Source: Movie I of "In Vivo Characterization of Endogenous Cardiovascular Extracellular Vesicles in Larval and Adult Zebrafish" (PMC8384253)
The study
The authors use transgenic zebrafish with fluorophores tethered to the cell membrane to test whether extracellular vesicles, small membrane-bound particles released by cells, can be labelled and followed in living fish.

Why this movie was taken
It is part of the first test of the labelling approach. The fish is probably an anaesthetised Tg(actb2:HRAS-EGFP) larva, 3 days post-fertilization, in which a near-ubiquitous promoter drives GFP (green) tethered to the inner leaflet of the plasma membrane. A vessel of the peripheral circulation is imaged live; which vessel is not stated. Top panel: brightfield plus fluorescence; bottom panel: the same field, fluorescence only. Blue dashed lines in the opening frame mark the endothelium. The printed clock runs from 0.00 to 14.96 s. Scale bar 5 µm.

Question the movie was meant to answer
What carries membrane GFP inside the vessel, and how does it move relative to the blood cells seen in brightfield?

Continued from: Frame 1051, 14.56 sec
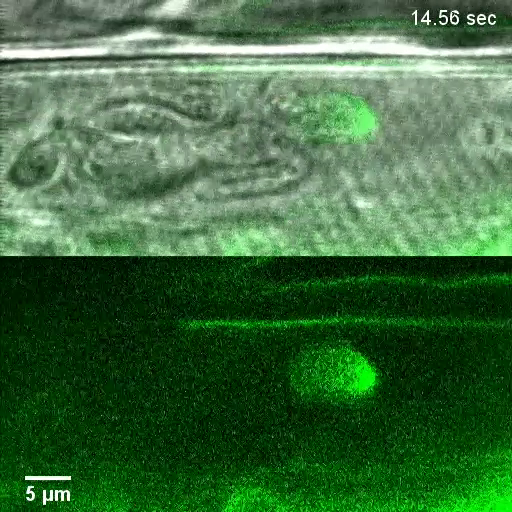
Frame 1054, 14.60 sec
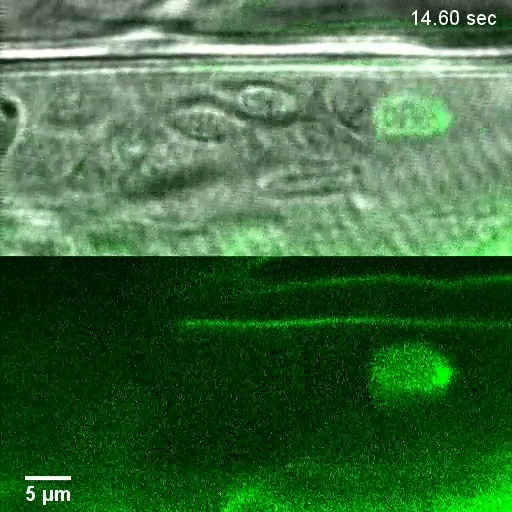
The blood carries the unevenly labelled body along as one cell-sized unit: its front, rear and bright cap all advance about 8–9 µm in 0.04 s, roughly 205–220 µm/s, within the range seen earlier. Because the cap keeps its place at the downstream end, a small bright cell or fragment merely overlapping in depth becomes less likely, though one stuck to the cell remains possible.

The cap narrows from nearly 3 to about 2 µm while membrane GFP over the rest looks more even, and the cell's textured interior shows better in brightfield. Rotation or a change in focal depth would explain this, as could membrane spreading from a polarized leukocyte's pole, but nothing detaches. A slim, weakly labelled cell toward the opposite wall, if correctly matched, moves about 6 µm, perhaps slowed by wall drag. No separate labelled particle is clear.

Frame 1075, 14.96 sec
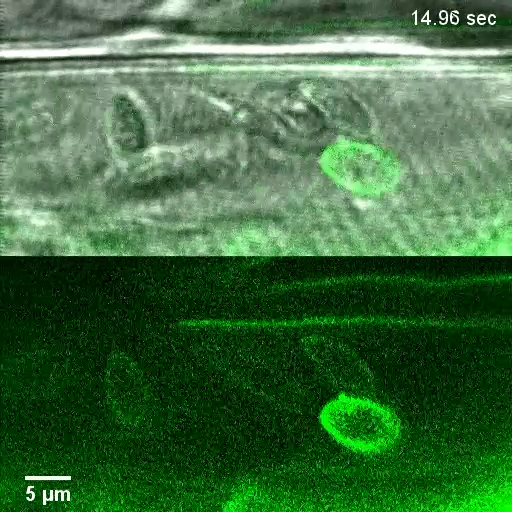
The heartbeat appears to drive one surge of flow through this segment, followed by easing. A recognisable pair of blood cells moves at about 150 then 200 µm/s until 14.74 s. A faintly GFP-rimmed cell and a rounder neighbour, if correctly matched, reach about 450 µm/s by 14.80 s, and the next strongly labelled cell slows from roughly 300 to 200 µm/s. This rise and fall within about 0.3 s supports pulsatile pumping.

The capped body leaves without visibly shedding. The new cell, about 9–10 × 6 µm, carries an intense GFP rim around a dimmer interior, matching its brightfield outline: plasma-membrane labelling of a smooth oval cell, either a high-expressing erythrocyte or a thrombocyte. A weakly rimmed neighbour keeps pace and touches or overlaps it. A bump under 1 µm wide beside them could be a membrane fold, bud or attached vesicle, but nothing detaches.

Overall, blood cells carry most luminal GFP, while four small particles tracked earlier, at 4.0, 8.9, 11.2 and 12.5 s, are probable free vesicles.

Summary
The heartbeat drives plasma and nucleated blood cells one way through a vessel about 16 µm wide, whose wall stays fixed. Cell speed rises and falls about 2.4 times per second, near 143 beats per minute, typically from about 170 to 450 µm/s. HRAS-tethered GFP, in the fish line inferred here, marks plasma membranes, so vesicles shed from labelled cells should carry it. Most blood cells are near background or faintly rimmed, such as the tilted ring at 7.80 s. A few are strongly labelled: a rimmed cell at 0.20–0.40 s, a 7 × 5 µm body at 2.68–2.88 s, at least two cells at 5.20–5.52 s, a large cell at 13.54–13.66 s, an unevenly labelled body at 14.44–14.66 s and a bright-rimmed oval at 14.96 s. These ride with their neighbours. Four submicron GFP spots also travel downstream without a cell outline: at 3.98–4.26 s, labelled by the authors as an extracellular vesicle, and at 8.86–9.22, 11.20–11.40 and 12.46–12.64 s.

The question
The movie largely answers this. Blood cells carry most of the visible luminal GFP: fluorescence matches brightfield outlines at 0.22, 1.70, 7.80 and 14.96 s, and intense cells move with weakly labelled ones (2.68–2.88 and 5.32–5.52 s). A minority travels in small particles separate from cells, probably vesicles, and their pace depends on where they ride. The two beside the wall opposite the sharp endothelial line move at about a third of the speed of the blood cells, the one about 2 µm from the labelled wall at about two thirds, and the one about 5 µm inside it at least as fast as the cells. All speed up or slow down with the flow, so none is held by the wall. Drag near the wall would explain the lag. Their identity and cellular source are unproven, small cell fragments cannot be excluded, particles too dim to detect cannot be counted, and no shedding is seen.

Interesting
First, GFP intensity differs sharply between blood cells of similar size. This could reflect cell type or patchy promoter activity; the difference is clear, its cause uncertain. Crossing the line to red erythrocyte (gata1) or thrombocyte (itga2b) reporters would separate these, and would show which cells could contribute most labelled vesicles.

Second, an intense cell trails a GFP-bearing process about 5 µm long at 5.50–5.52 s. It could be a membrane tether drawn out by shear, and a possible vesicle source. My confidence is low to moderate, because a neighbouring cell edge could overlap it and nothing detaches. Faster volumetric imaging while flow is slowed could test this.

Third, three of the four particles lie within about 3 µm of a wall, on both sides of the vessel. Exclusion from the cell-rich centre could place them there, and slow plasma would give them more time beside endothelium; but slow particles are also easier to see, and four may be chance. Mapping many tracked particles across the vessel, with GFP restricted to endothelium or blood cells, would test position and origin.

